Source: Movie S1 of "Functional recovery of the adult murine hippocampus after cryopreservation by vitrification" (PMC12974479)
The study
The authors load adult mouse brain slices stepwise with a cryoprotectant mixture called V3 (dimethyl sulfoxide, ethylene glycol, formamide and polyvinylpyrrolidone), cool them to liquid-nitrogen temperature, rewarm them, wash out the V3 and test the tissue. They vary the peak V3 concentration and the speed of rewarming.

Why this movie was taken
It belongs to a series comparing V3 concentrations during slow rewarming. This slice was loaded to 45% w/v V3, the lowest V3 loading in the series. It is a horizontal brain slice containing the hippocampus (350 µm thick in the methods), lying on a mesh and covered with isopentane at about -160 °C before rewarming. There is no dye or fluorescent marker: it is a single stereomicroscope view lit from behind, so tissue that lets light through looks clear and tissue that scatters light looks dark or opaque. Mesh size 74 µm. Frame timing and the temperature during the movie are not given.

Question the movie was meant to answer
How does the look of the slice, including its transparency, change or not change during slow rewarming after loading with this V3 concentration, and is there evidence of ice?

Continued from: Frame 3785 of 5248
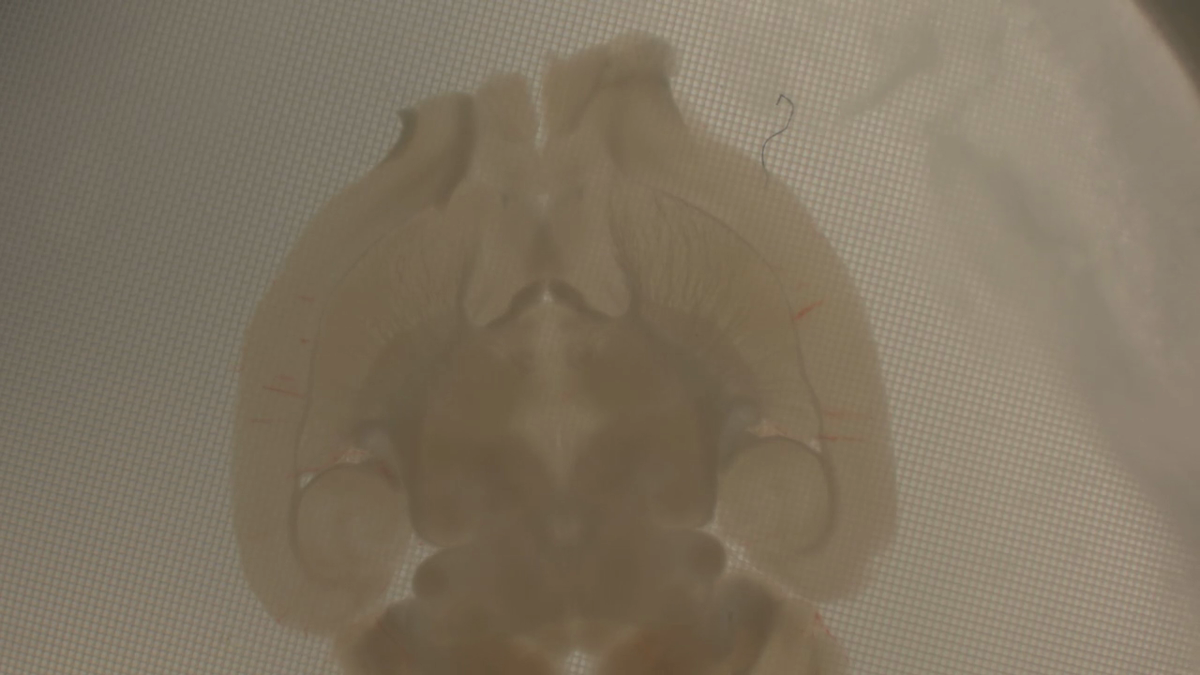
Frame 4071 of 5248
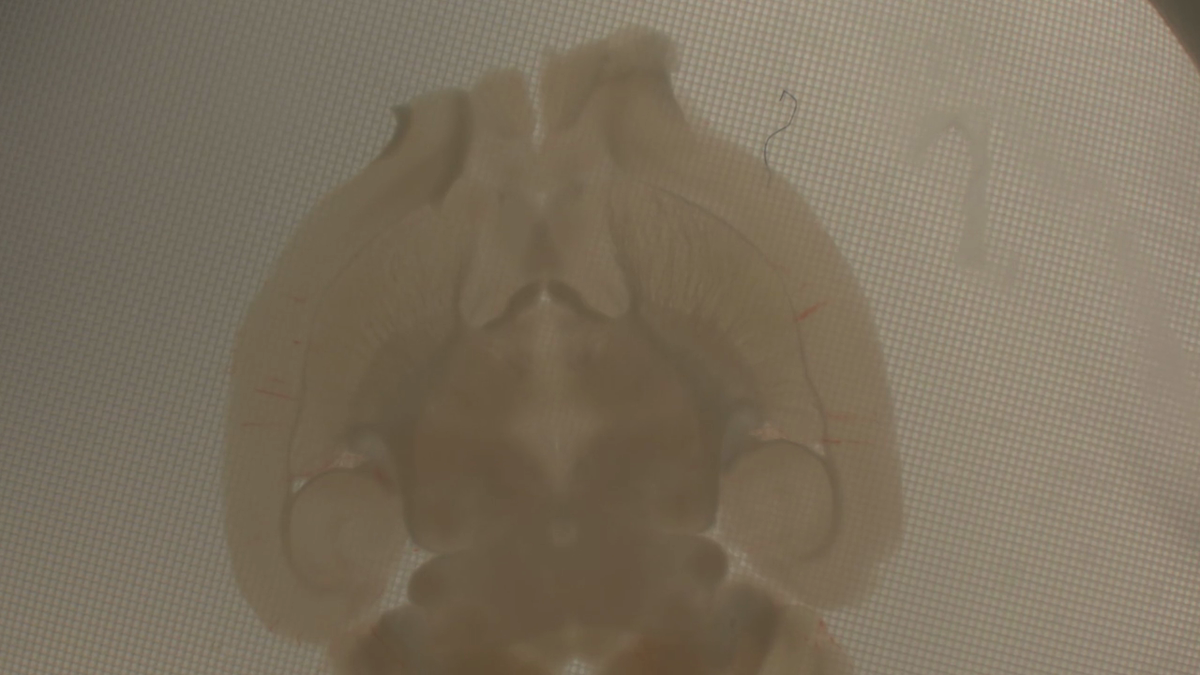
The grey matter shows little further change that can be credited to melting ice. Cortex, striatum and hippocampus stay translucent, the thalamus and midbrain stay darker, and no opaque front or patch appears. If fine ice is dissolving into the V3-water, it is doing so too gradually to register here, or little remains; lasting myelin scattering would keep the deep regions dark either way.

The slice looks about 2% wider, mostly late in the interval, but the stray fibre and the rim of the field move outward in proportion. That points to a change of focus or magnification, not to tissue swelling as water moves or cells take up solute. The same change could sharpen the striatal fibre bundles. Within the thalamus, paler zones beside the midline fade into a more even tone, perhaps through shifting scattering there, though changing haze or focus could do the same. The external capsule line stays unwidened beyond this scaling, so there is no evidence of a spreading crack.

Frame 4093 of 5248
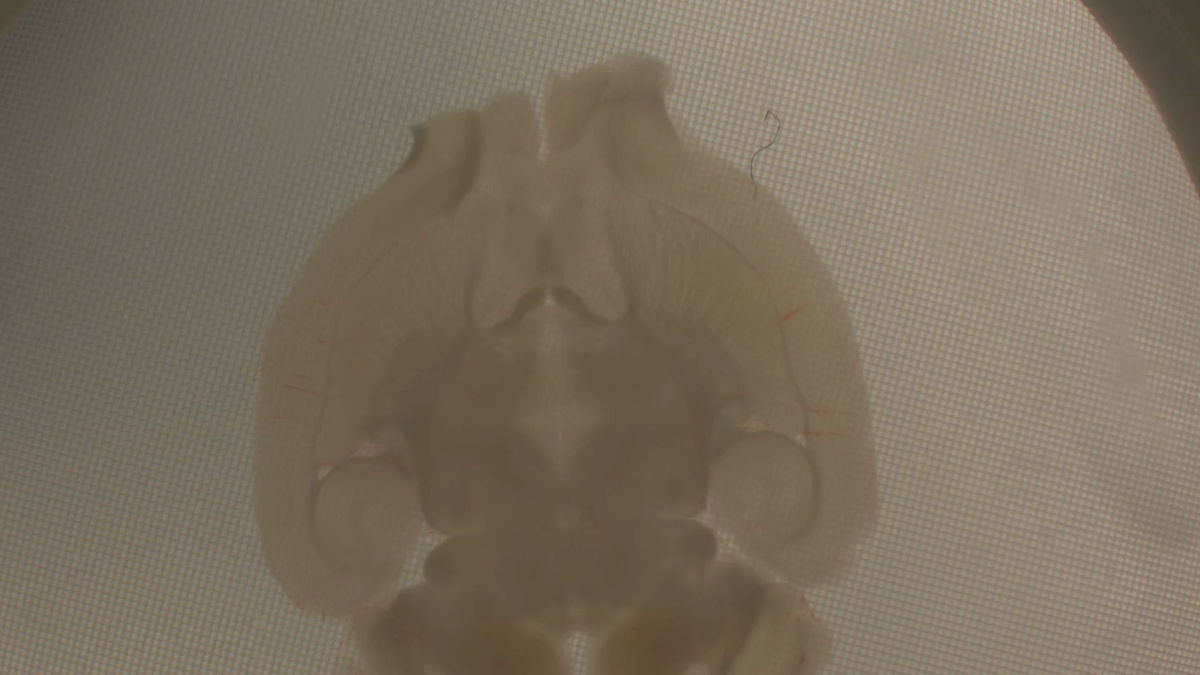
The slice shows no visible change in ice state over this brief interval. Cortex, striatum and hippocampus stay translucent, with mesh texture still faintly showing through the outer cortex, while thalamus and midbrain remain darker, consistent with lasting scatter from myelin, residual ice or both.

The brain looks about 8% narrower, but it has probably not shrunk by losing water. The stray fibre shortens in proportion and the rim of the field moves inward, so magnification has changed, mostly within a few frames before settling. Osmotic water loss would shrink the tissue without shortening the fibre. Relative to the slice, the septal borders, external capsule and ventricular clefts keep their proportions, giving no sign of local swelling or spreading cracks. This also supports treating the earlier 2% widening as optical.

A smudge disappears from the area beyond the cortex, again probably frost or condensate clearing outside the tissue rather than ice melting within it.

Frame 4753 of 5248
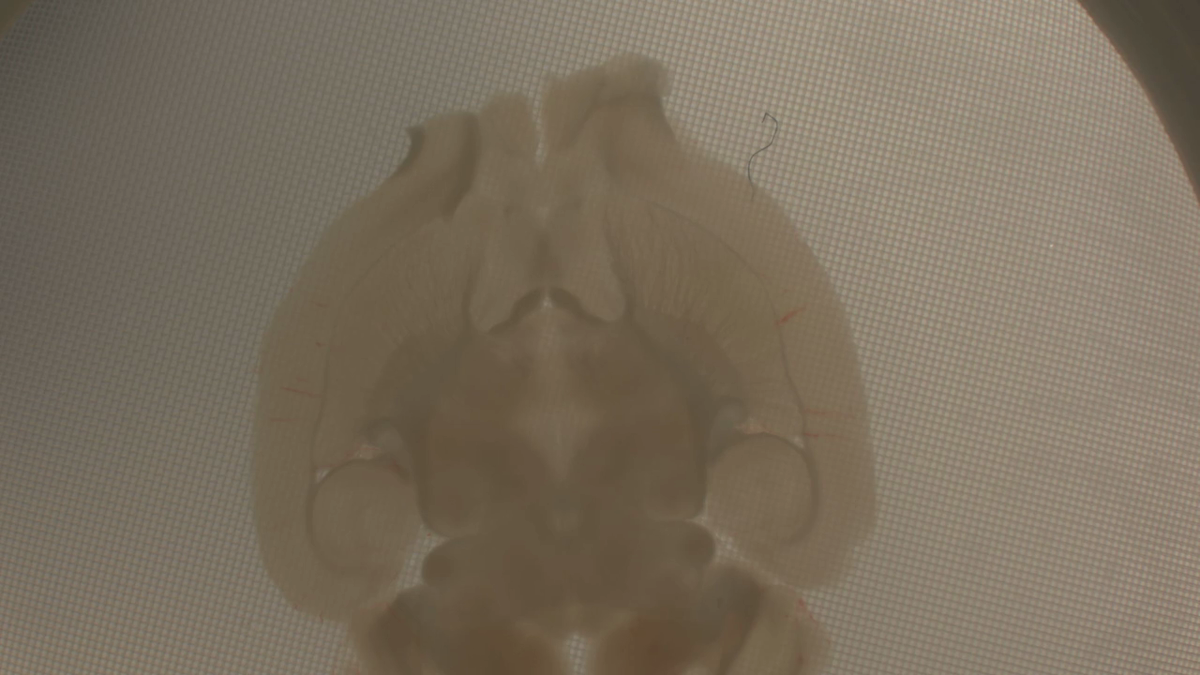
The slice is at an optical plateau. Cortex, striatum and hippocampus stay translucent, with mesh texture still visible through them, while the thalamus, midbrain and tracts stay darker. No region changes by more than about a percent relative to the lit field, and no opaque front or patch appears, so there is no visible sign of new ice or of further melting. The fimbria medial to each hippocampus and the striatal bundles keep the same contrast with neighbouring grey matter, so myelinated tissue is not still changing either.

Such stability over a long interval fits ice having melted from the grey matter, leaving myelin as the main scatterer. A pause in warming would look similar without a temperature reading, but would not explain why the clearing ended with the mesh already showing through. Tissue width, the external capsule line and the ventricular clefts hold steady, giving no evidence of swelling or cracking. Faint smudges that come and go near the stray fibre lie outside the tissue.

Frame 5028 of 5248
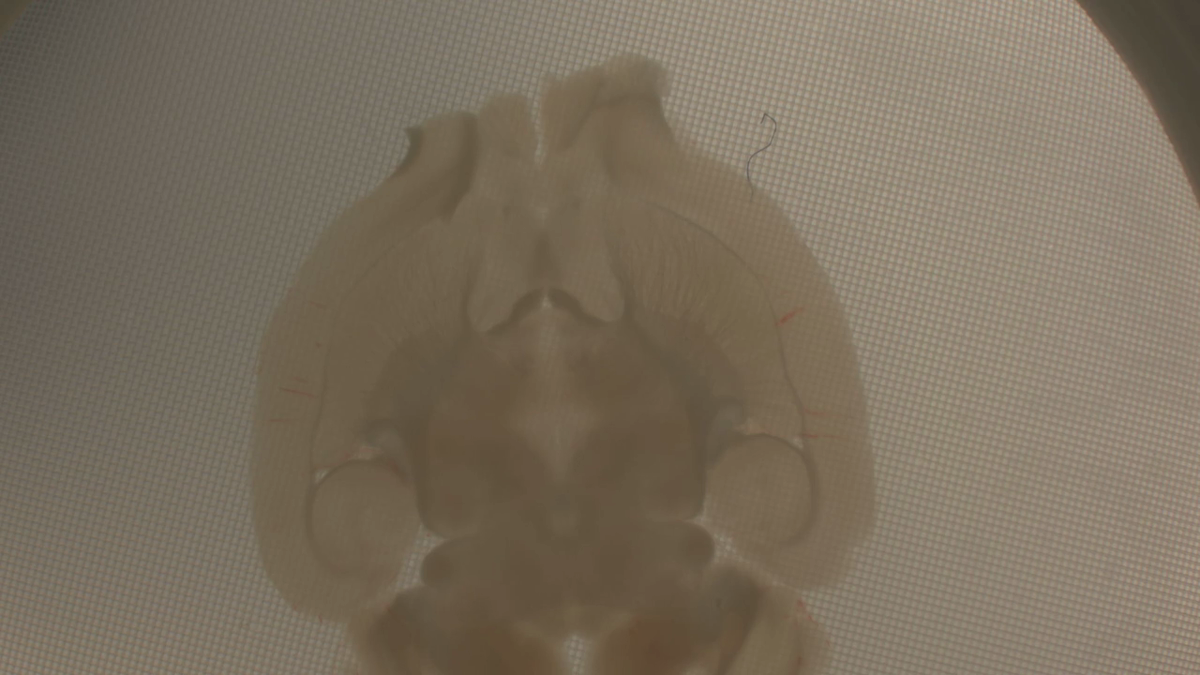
The slice stays on its optical plateau, with no opaque patch or front to suggest new coarse ice. Cortex, striatum and hippocampus remain translucent, with mesh showing through them, while thalamus and midbrain stay darker, consistent with lasting scatter from dense myelin. The tissue transmits the same share of the background light at both ends of the interval, so no melting or refreezing is visible. Any slight gain in crispness is shared by the stray fibre outside the tissue and belongs to haze or focus.

The external capsule line keeps its course from the hippocampus forward around the lateral striatum on both sides, neither lengthening nor widening. A crack spreading along this weak plane should lengthen or open as the tissue warms, so the line is more probably a myelin boundary or a shallow cleft that was already there. Steady tissue width and ventricular clefts show no gross swelling, but cannot reveal membrane or synapse damage.

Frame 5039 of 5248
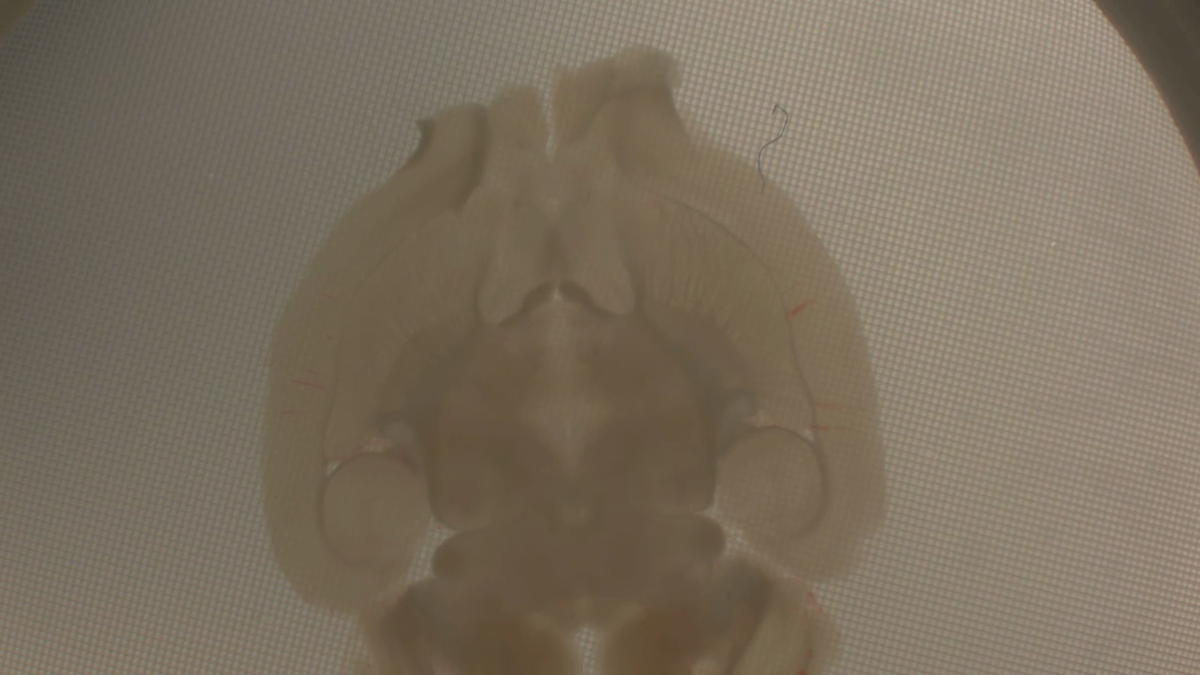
The slice shows no visible change in its ice state over this brief interval. Cortex, striatum and hippocampus stay translucent, mesh texture still shows faintly through the outer cortex, and thalamus and midbrain remain darker, so the tissue is still on its optical plateau. Any remaining fine ice is not melting or growing fast enough to register here.

The brain, the stray fibre and the rim of the field all shift together by about the same amount while tissue width holds. The whole preparation has therefore moved relative to the camera, and the tissue has not swollen, shrunk or slid on its mesh. Slight softening of the fibre and some cortical vessels fits motion blur, not renewed scattering from ice. The external capsule line keeps its course around the striatum without widening, so a sharp jolt gives no sign of opening it. That slightly favours an anatomical boundary over a loose crack, but does not settle it.

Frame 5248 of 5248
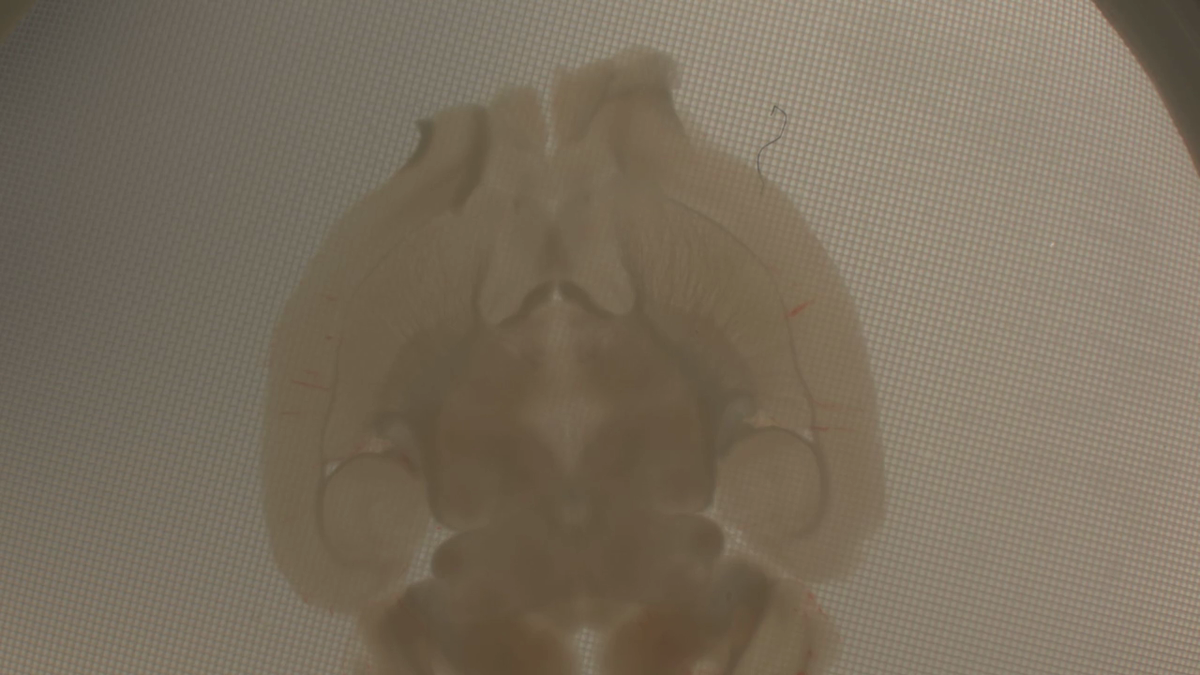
The slice ends the recording on its optical plateau, with no visible sign of ice growing or melting over this interval. Cortex, striatum and hippocampus stay translucent, while thalamus, midbrain and tracts stay darker. Striatal fibre bundles, cortical vessels and the external capsule look slightly crisper, but so do the stray fibre and mesh outside the tissue, so clearer optics or settling after the jolt explain this better than further clearing.

Across the movie, grey matter went from darker than the tracts to paler than them, the usual pattern of an unfrozen slice. This is best explained by ice, formed during or soon after cooling, melting into V3-water and leaving myelin as the main scatterer. Companion movies of slices loaded to 0% and 53% show the same reversal, while the vitrified 65% slice shows none. No opaque front ever crossed this tissue, probably because it had crystallised before the recording began; 45% V3 very probably failed to keep it ice-free. The stable outline and clefts argue against gross cracking or swelling, and say nothing about membranes or synapses.

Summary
Neurons, glia, myelin and vessels in this slice sit in water mixed with V3, whose solutes interfere with ice formation. During cooling, that mixture can become glass, form ice, or both; ice scatters light, and so does myelin wherever its refractive index differs from its surroundings. At frame 1 the slice already hid the mesh behind it, and cortex and striatum were darker than the fibre tracts, the look of crystallised tissue. All regions then lightened slowly, cortex and striatum more than tracts, so contrast faded by about frame 1695 and afterwards reversed. Clearing of the grey matter sped up after about frame 2700 and ended rather abruptly near frame 3300. By then cortex passed about 80 to 90% as much light as the surrounding field, up from about 64%, mesh was becoming visible through cortex, striatum and hippocampus, and tracts were darker than grey matter. Thalamus and midbrain stayed darker. From then to 5248 the tissue stayed on an optical plateau; changes in size, position and overall brightness were optical or mechanical. The likeliest account is ice, present from the start, melting into V3-water and leaving myelin as the main scatterer.

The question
The movie clearly shows how the look changes: the slice starts opaque, with pale tracts (frame 1), loses contrast (1695), gains translucent grey matter and dark tracts (by about 3300), and stays so to the end. No whitening wave or opaque front marks new ice growing during warming, probably because the slice had already crystallised during cooling. The evidence for ice is indirect in this movie but strong beside the companion movies. The vitrified 65% slice keeps dark tracts and visible mesh throughout slow rewarming. The 0% slice, with no V3, makes the same reversal, so index matching by V3 is not needed to explain it. In slices loaded to 52% and 53%, tissue turns dark with pale tracts as it crystallises, and back on melting. So 45% V3 very probably did not keep this slice ice-free. Without temperature, the movie cannot say when ice formed or at what temperature it melted, and it cannot show damage to membranes or synapses.

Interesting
1. Grey-white contrast reverses. Water-rich grey matter probably held more light-scattering ice than lipid-rich tracts. I am confident that ice is the main cause, less so about why tracts stay pale when frozen. Raman or X-ray mapping of ice in grey and white matter of a frozen V3-loaded slice would test this.

2. Clearing accelerates and then stops near frame 3300. In a partly frozen solution the remaining ice melts over a range of temperatures and is gone at the solution's melting point, which fits. I am moderately confident, because warming rate is unknown. A thermocouple beside the slice, with calorimetry of 45% V3, would show whether the stop falls at that melting point.

3. Thalamus and midbrain stay darker than cortex and hippocampus. The vitrified 65% slice shows the same difference, so dense myelin probably suffices, though uneven V3 penetration could add to it. A myelin stain and Raman mapping of V3 in the same slice would test this.

4. A thin line emerges along the external capsule on both sides as the tissue clears, without widening. A similar line appears in the 0% and 53% slices as they melt, so I favour a myelin boundary over a crack, with moderate confidence. Electron microscopy of the slice afterward, alongside a V3-loaded, uncooled control, would show whether tissue had separated.

